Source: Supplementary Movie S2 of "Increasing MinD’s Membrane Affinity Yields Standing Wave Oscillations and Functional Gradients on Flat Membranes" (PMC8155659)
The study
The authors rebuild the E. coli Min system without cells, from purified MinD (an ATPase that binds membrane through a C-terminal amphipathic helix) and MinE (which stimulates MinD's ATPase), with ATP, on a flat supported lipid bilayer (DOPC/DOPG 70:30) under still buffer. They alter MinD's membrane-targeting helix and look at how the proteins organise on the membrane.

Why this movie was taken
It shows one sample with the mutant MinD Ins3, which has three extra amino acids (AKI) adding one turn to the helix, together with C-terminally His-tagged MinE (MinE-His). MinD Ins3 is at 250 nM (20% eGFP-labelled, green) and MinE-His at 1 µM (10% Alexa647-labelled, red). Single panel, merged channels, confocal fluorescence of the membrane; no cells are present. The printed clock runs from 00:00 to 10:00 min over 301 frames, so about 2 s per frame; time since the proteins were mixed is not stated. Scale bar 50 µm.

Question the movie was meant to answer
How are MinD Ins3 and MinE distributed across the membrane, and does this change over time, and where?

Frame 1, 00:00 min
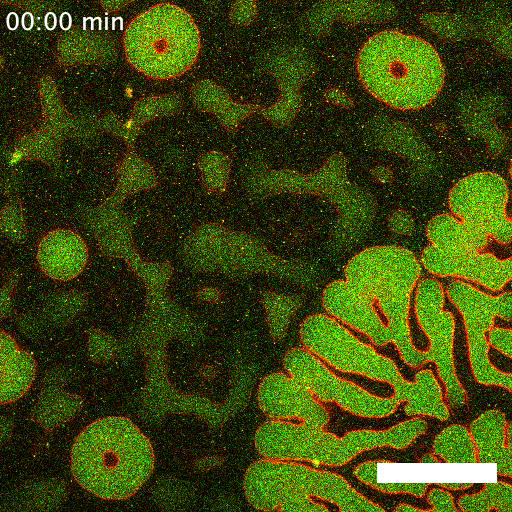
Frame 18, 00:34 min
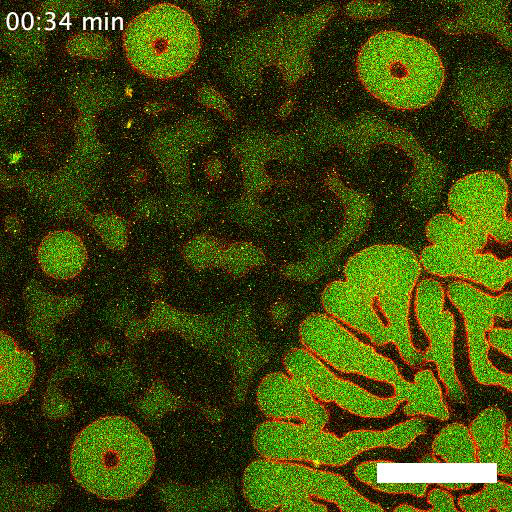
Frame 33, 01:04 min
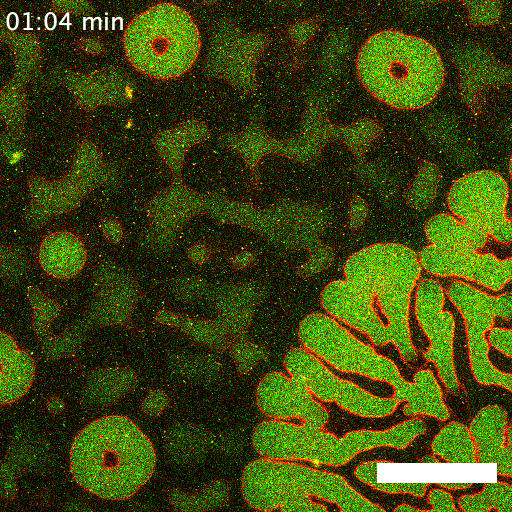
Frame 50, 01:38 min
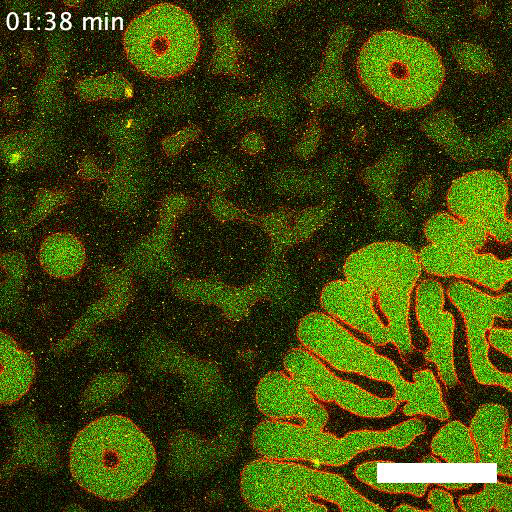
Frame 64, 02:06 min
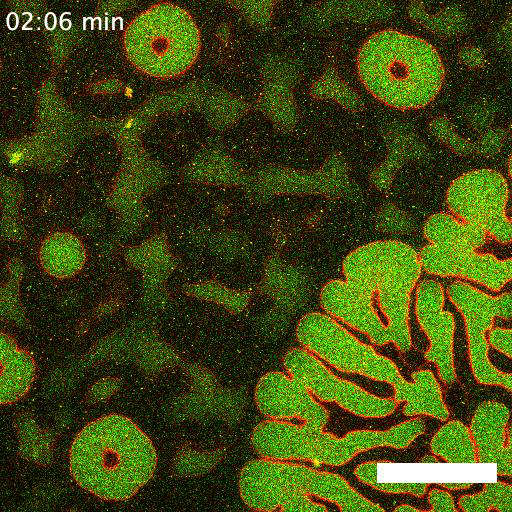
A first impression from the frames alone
Two MinD/MinE states coexist under one buffer: slow MinE-edged domains and a fast standing-wave-like pattern. Seen: dense, sharply bounded MinD domains keep recognisable outlines for 10 min, while dim patches tens of micrometres away swap with gaps about every 75-80 s. MinE lines the edges in both states, so an MinE edge does not by itself dictate fast removal. Known: coexisting Min patterns have been reported, so coexistence alone is not unprecedented. Inference: the longer helix may make the system bistable, with high- and low-MinD branches that each persist at the same bulk concentrations. Local lipid differences or mixing history could also set the two states.

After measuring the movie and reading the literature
Frozen and blinking Min patterns share one membrane
In one movie of an artificial membrane, the bacterial MinD and MinE proteins form dense, slowly changing patches beside a dimmer pattern that switches on and off about every 75 seconds, a coexistence that the authors already report.

What could not be tested comes first: there is no lipid dye, no erasure or FRAP, no wild-type movie under these conditions, and no known time since mixing. The cause of the two behaviours is therefore inferred.

What is seen is clear, in one field of one movie. Dense MinD patches persist while dim ones swap with gaps: 32 of 33 bright patch snapshots keep their core 76 s later, against 1 of 119 dim ones. The dim pattern inverts at 76 s and returns at 150 s, so the reader's 75-80 s is a half-period. Dense edges creep at a median 0.2 um/min, dim ones at about 5. The brightness histogram has two humps, though pixels sorted only by their variation overlap at the tails. Drift, bleaching and repeats do not explain this.

Two parts need correction. MinE does not line both states alike. Its rim is strong on dense domains overall, but in the dim zone only retreating edges carry a weak one and advancing edges none. The disc that dissolves hardly has a rim excess at all. Rims therefore go with near-stasis in one setting and retreat in the other, which supports the reader's narrower point as a correlation. Nor do all dense domains last: of five discs, one vanishes by about eight minutes, one opens and shrinks, and three hold or grow. The vanished disc's site darkens and brightens once, less than a full cycle, before the movie ends. Dense area is gained where existing domains advance; I saw no new domain arise.

Multistability is the best explanation, about 65% likely; a slow transient after mixing is the main rival. Nearly constant total dense area favours the former. The longer helix as cause is not supported as stated, because wild-type MinD at 750 nM also shows coexistence. None of the other three movies contains lasting dense islands, although one is from the same sample.

The source paper already reports the finding: it says the patterns 'coexisted and interconverted', names multistability, and shows this field as Fig S3b. Figs S5 and S6 place the condition beside a stationary regime. Coexisting, interconverting Min patterns were also published for a shortened MinE, and multistability has been analysed elsewhere.

What is left is a lead: the one small disc dissolves faster as it shrinks, while two of three large discs hold their radius. With one case, it shows no rule. The observation is confirmed but already reported.

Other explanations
1. Slow transient or mixing history: dense domains are leftovers or seeds (about 20%). For: mixing time unknown, ten minutes is short, 2 of 5 discs lose area, no new domain seen to arise. Against: total dense area is steady.
2. Fixed bilayer or lipid differences (about 10%). For: no lipid dye; 3 of 5 discs hold their place. Against: one disc dissolves and its site then changes with time like its surroundings, one ring opens, some edges move several um.
3. Display, focus or bleaching artefact (below 3%). For: lower discs brighten (127 to 157), and contrast was adjusted by the authors. Against: both behaviours share each frame; drift below 1 px.
4. One continuum of MinD density (below 10%, overlapping with the above). For: overlapping tails when pixels are sorted by variation only, and a histogram valley that is not empty. Against: the valley itself and the patch test, 32 of 33 against 1 of 119.

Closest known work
Nearest: PMC8155659 (opened; source), same movie and same claim. Left as new are only measurements: edge speeds, which dynamic edges carry MinE, the dissolving disc.
PMC6922632 (opened): Figure 2-video 3, patterns of very different length and time scale coexist and continually transition into one another with MinE(2-31)-msfGFP; MinE altered instead of MinD.
PMC8175580 (opened): multistability, hysteresis and spatial coexistence of Min patterns set by bulk height; the types are oscillations and waves, and multistability was not seen at their largest bulk height, so it is not a direct match to a deep open chamber.
PMC9177070 (opened): hysteresis of wave mode in artificial cells, multistability offered as a possible cause.
PMC5473585 (opened): MinE helix mutants; passages returned do not concern coexistence.
PMC9883515 (abstract only): multistability of wave direction under flow.
Papers on stationary patterns with tagged MinE and on bursts/amoebas were searched for and not retrieved.

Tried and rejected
Bleaching, drift, repeats and focus tilt as causes. Equal MinE rims in both states: rejected. Strong rim on every dense disc: rejected, nearly absent on the dissolving one. Permanence of all dense domains: rejected. Mixture-model component count: not informative, BIC fell with every added component. Sorting pixels purely by temporal variation: leaves overlapping tails, so the patch test was used. Small-disc radii after frame 240 in a check: discarded, they trace a dynamic patch. Earlier wording that conversion runs 'both ways' as free interconversion: narrowed, since gains appear as advance of existing domains.

